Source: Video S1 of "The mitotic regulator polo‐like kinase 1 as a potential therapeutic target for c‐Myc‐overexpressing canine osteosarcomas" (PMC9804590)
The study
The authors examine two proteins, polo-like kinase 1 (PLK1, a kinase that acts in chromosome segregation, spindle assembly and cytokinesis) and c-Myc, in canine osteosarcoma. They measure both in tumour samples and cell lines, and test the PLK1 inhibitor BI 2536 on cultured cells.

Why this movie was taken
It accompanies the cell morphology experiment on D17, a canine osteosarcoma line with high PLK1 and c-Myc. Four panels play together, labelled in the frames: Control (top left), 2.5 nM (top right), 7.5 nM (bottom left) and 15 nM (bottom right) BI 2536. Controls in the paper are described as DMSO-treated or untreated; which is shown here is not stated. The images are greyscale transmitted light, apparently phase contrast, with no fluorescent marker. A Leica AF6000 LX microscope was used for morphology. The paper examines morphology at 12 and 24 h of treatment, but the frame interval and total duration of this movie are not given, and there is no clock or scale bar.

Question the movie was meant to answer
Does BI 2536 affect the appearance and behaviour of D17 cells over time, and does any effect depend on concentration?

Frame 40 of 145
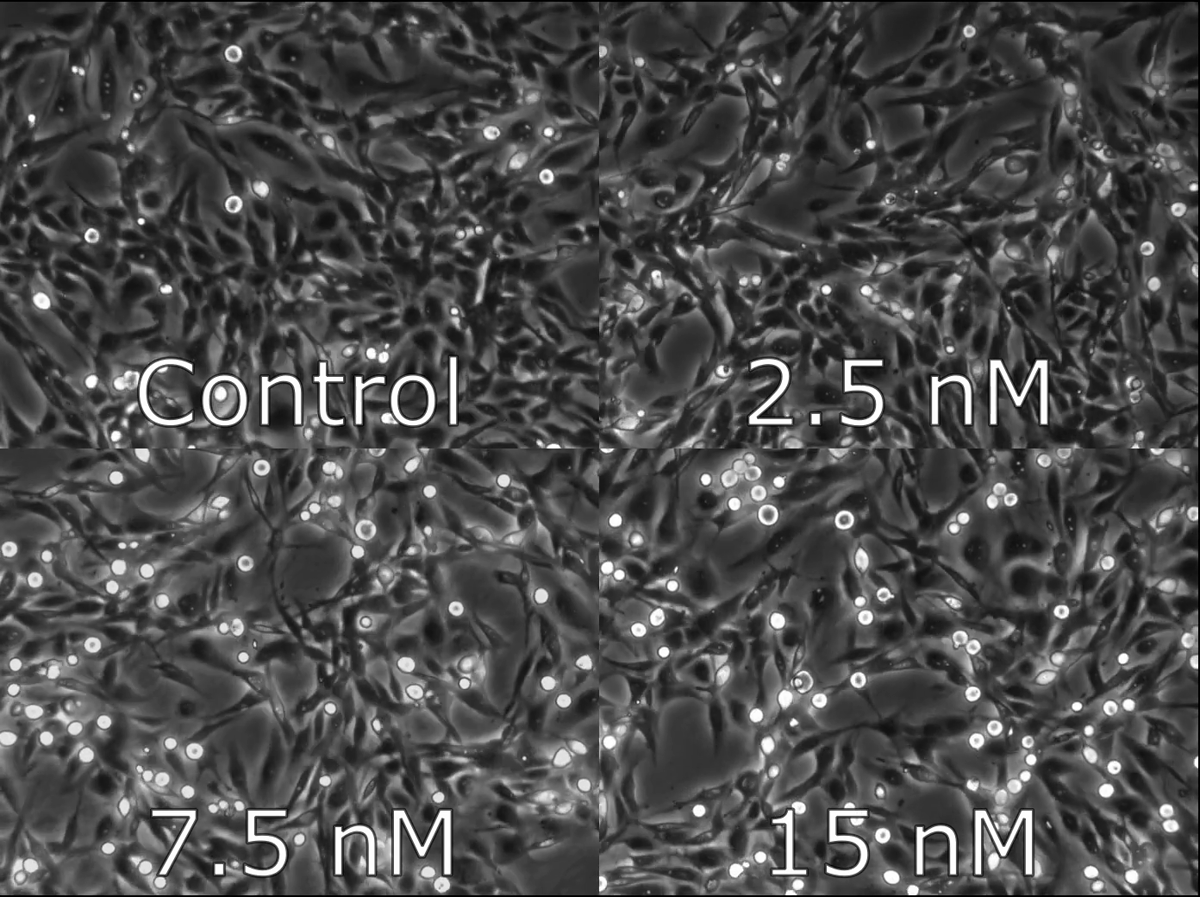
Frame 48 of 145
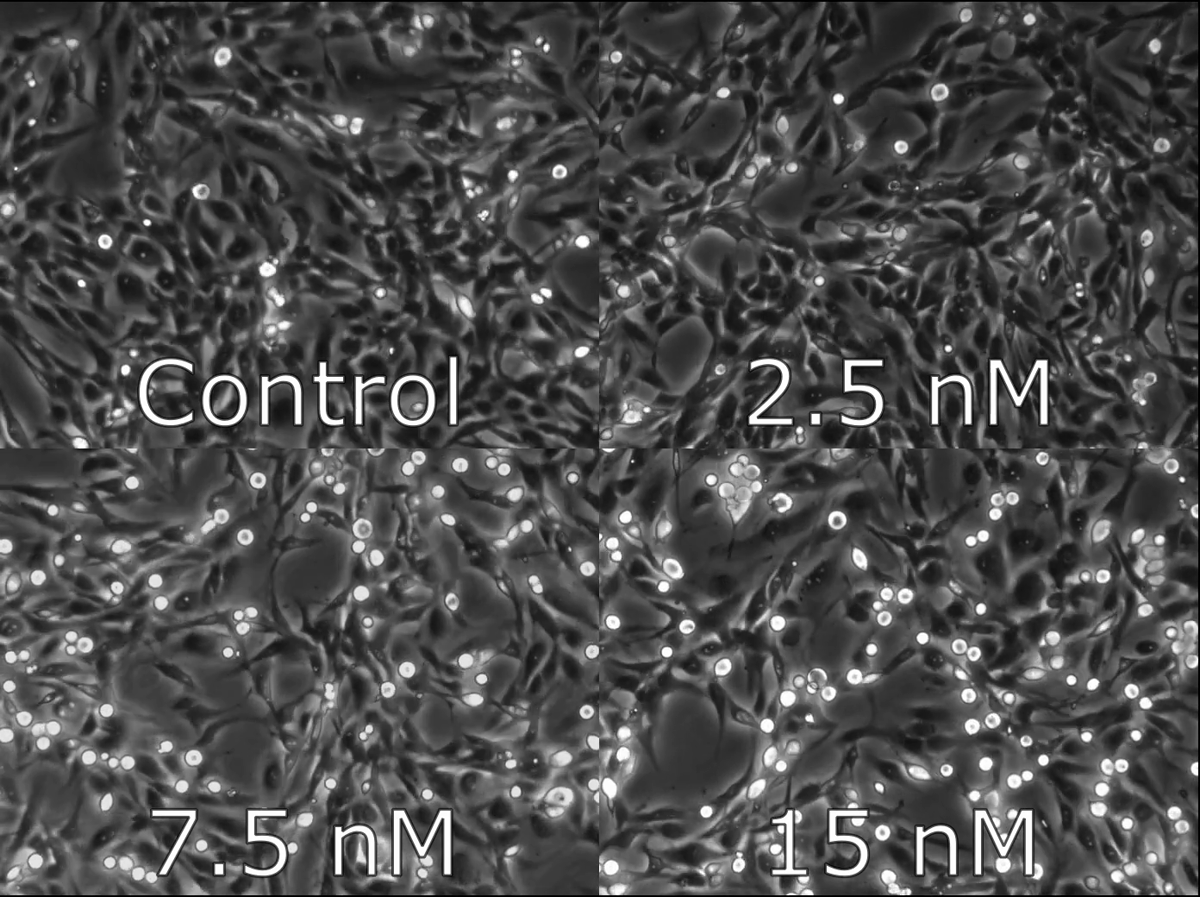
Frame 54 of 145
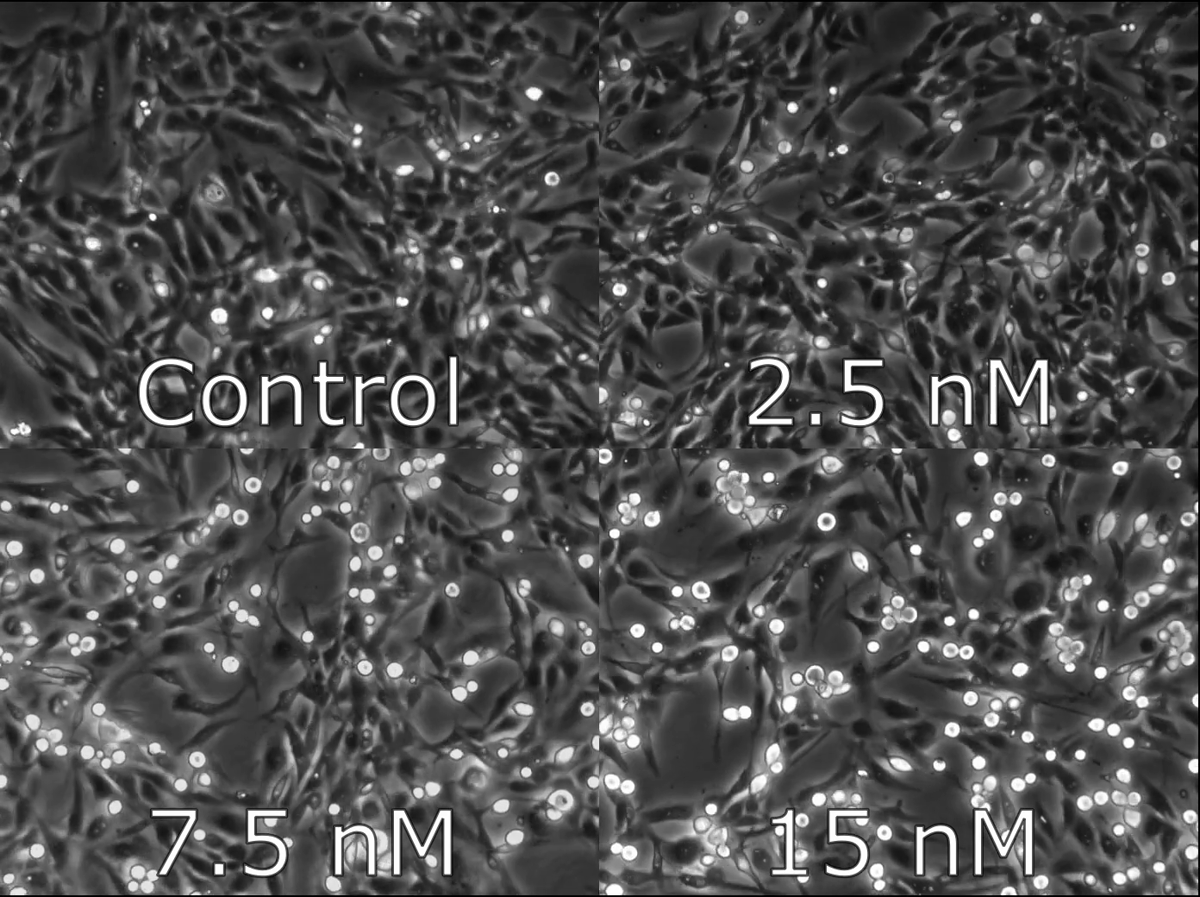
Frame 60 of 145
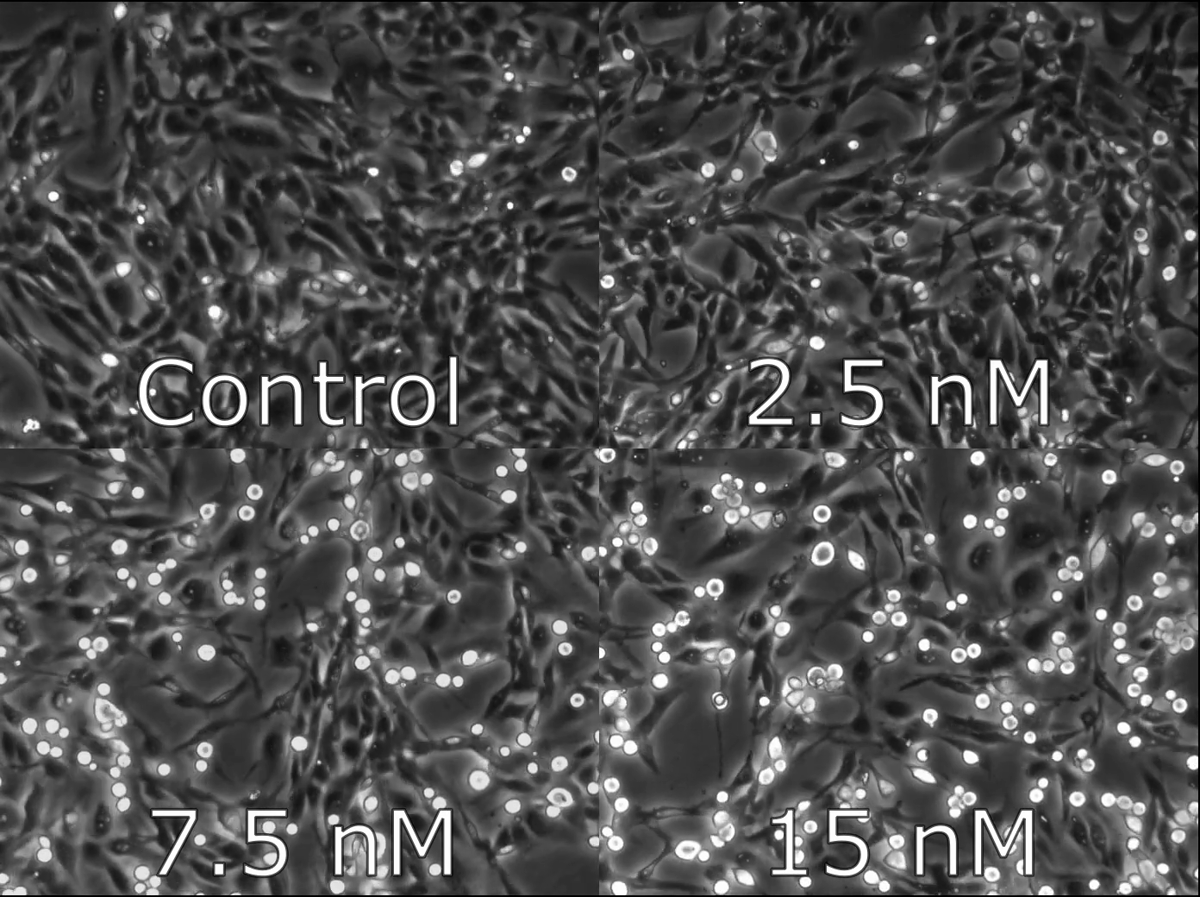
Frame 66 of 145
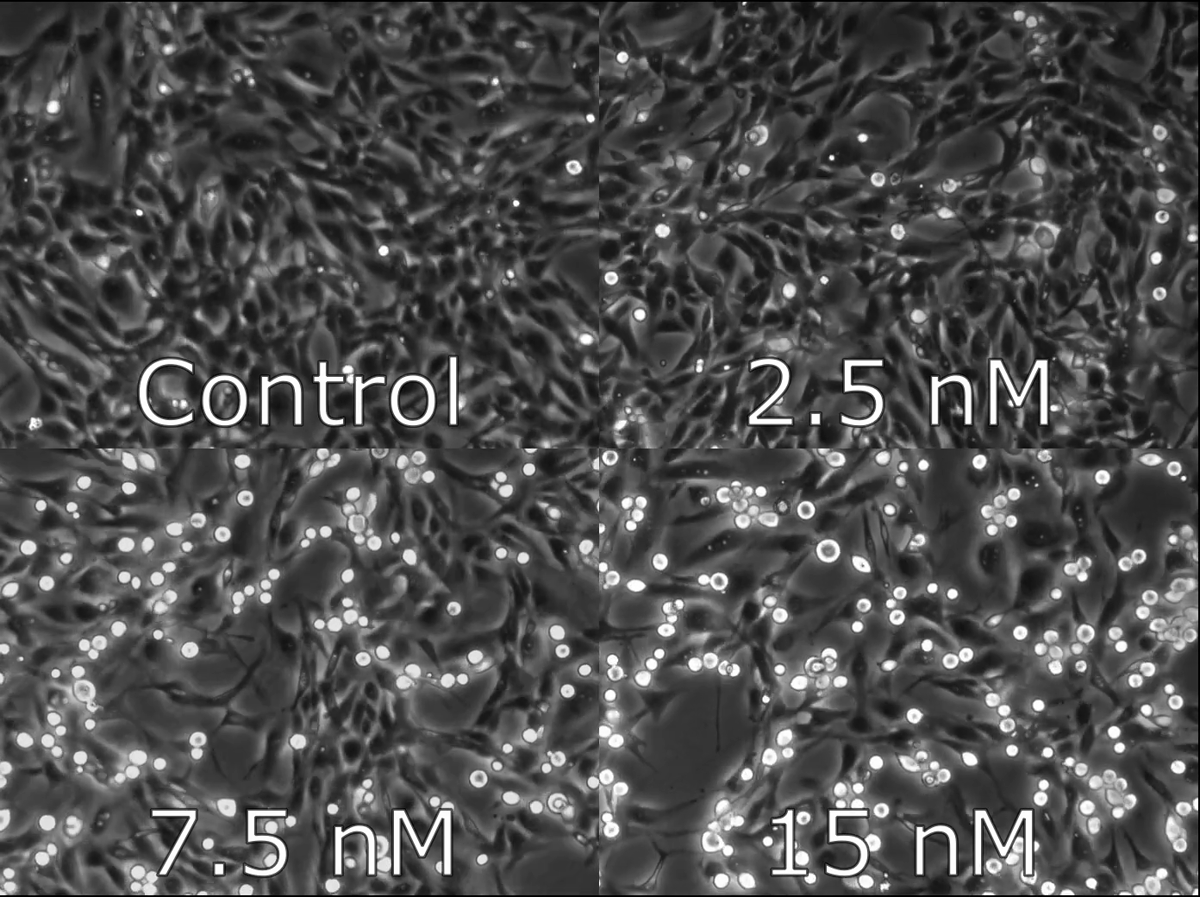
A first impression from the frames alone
A thin-rimmed round body with an inner sphere or crescent lasts tens of frames: possible cell-in-cell structure. Seen: from about frame 33 one member of this group is a thin ring with a brighter body inside or against its edge, unlike the uniformly bright spheres beside it. A similar double-contoured form is visible at many later times (38-50, 58-66, 75-79, 87). Known: entosis, in which one cell is drawn into another, has been linked to mitotic rounding and weakened substrate adhesion in other cells. Inference: prolonged rounding with retained cell-cell contact could favour it here. A giant bleb, a vacuole, a swollen dead cell or one cell lying over another would look similar, and identity over the whole period is not certain. The notes treat this only as a lobed cell.

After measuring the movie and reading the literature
Apparent cell inside a cell is probably overlap
In one cluster of drug-treated dog bone-cancer cells, a shape that looks like one cell inside another is probably a small round body lying over or under a larger one, because it is seen sticking out past the larger one's edge both before and after it looks enclosed.

What decides between enclosure and overlap, optical sections or two membrane labels, is not available, and my brightness test for a body sticking out past the rim was not specific in this crowded cluster. The conclusion rests on following one object by eye, frame by frame.

The first reader saw a real object. In the 15 nM culture a pale, thin-rimmed round body carries a brighter spot or crescent in frames 33-88, at times target-like. No jump falls inside this period; one at 30/31 comes just before the group appears.

Before the target-like phase the small body is not inside. In frame 32 it is a whole sphere beside the larger one. In 11 of 16 frames from 33 to 48 part of it lies outside the rim, while a lens-shaped patch lies inside. The 'inner sphere' of those frames is largely the patch where two outlines cross. In 51-56 a small body sits at or beyond the rim, though its identity is uncertain around 50-57.

From 63 to 88 the evidence does not favour overlap directly: clear protrusion is seen in 0 of 26 frames, and in four the spot is concentric. Then the cluster shifts and compacts, and in 4 of 4 frames (90-93) part or all of the small body is outside the rim (positions by eye). A body resting on another would do this when a cluster rolls. An adjoining pair of plainly overlapping spheres shows the same inner ring and crescents, so overlap is enough to make the picture.

I put overlap at about 80%, lower than the early frames alone would suggest because of the 26 undecided frames; temporary invasion with release about 12%; bleb or vacuole about 6%. Continuity of the small body, its nature as a cell, and any role of the drug are untested. Attempts to count such figures by dose failed their positive control, so nothing is claimed beyond this one object.

The paper describes rounded and floating cells only. Its Figure 5 image at 15 nM, 12 h appears to be movie frame 72, with this cluster cut by the lower edge and unmarked; Figures 6-8 and the supplements do not address enclosure. The nearest paper opened, PMC5505699, shows with confocal imaging that antimitotic drugs raise entosis in epithelial cells. Cannibalism is known in canine tumours (PMC4631112). I found no report for PLK1 inhibition or canine osteosarcoma, but this movie does not supply one.

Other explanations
1. Temporary or failed invasion with release in 63-88, about 12%. For: 26 consecutive frames within the outline (about 4 h if 10 min per frame, inferred); antimitotic drugs promote entosis in epithelial cells. Against: earlier partial overlap looks the same, no closing-over step is seen, the body leaves within about 4 frames as the cluster shifts. Not excluded.
2. Bleb or vacuole of one cell, about 6%. For: thin translucent rim; narrow link from the spot to the right-hand neighbour in about 65-81. Against: whole separate sphere in 32 and detached-looking ball in 92-93, if these are the same body.
3. Swollen dying cell with condensed contents, about 2%. For: pale body, later debris in the cluster. Against: the spot ends outside the rim.
4. Splice or focus artefact alone: unlikely; no jump in 31-142, neighbours sharp.

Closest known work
Nearest: PMC5505699 (opened, passages). Taxol, nocodazole and STLC arrest 16HBE cells in prometaphase, increase rounding and raise cell-in-cell formation, by time-lapse and confocal. Same: antimitotic rounding in adherent culture. Differs: epithelial cells, other drugs, optical proof of enclosure. What is left as new here: nothing shown; only an untested possibility for one object in canine osteosarcoma under a PLK1 inhibitor.
PMC4631112 (opened, passages): cell cannibalism in four feline and canine tumours (carcinomas, one mesothelioma), fixed material; not osteosarcoma, no drug, no live imaging.
PMC9816111 and PMC10787830 (abstract openings only): entosis-like process with lengthened mitosis in mouse Pals1 mutants; entosis independent of E-cadherin in liver cancer.
Searches for PLK1 inhibitors with entosis and osteosarcoma with cell-in-cell gave no direct match; the search covers titles and abstracts only.

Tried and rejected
Rim brightness as proof of protrusion: fails specificity near neighbours; first null in a check was seeded on the wrong place and drifted, so its 269 of 576 is void. Full-square template: the known example scored only 0.41-0.43 at 77-78. Masked template: 0.34-0.68 on the example at the frames sampled, best hits ordinary small spheres in every panel. Both failed their positive control, so there is no count by dose. Automatic inner-disc fits jumped to the crescent or background in several frames of 33-56. Blind crops of other clusters were mostly uninformative.

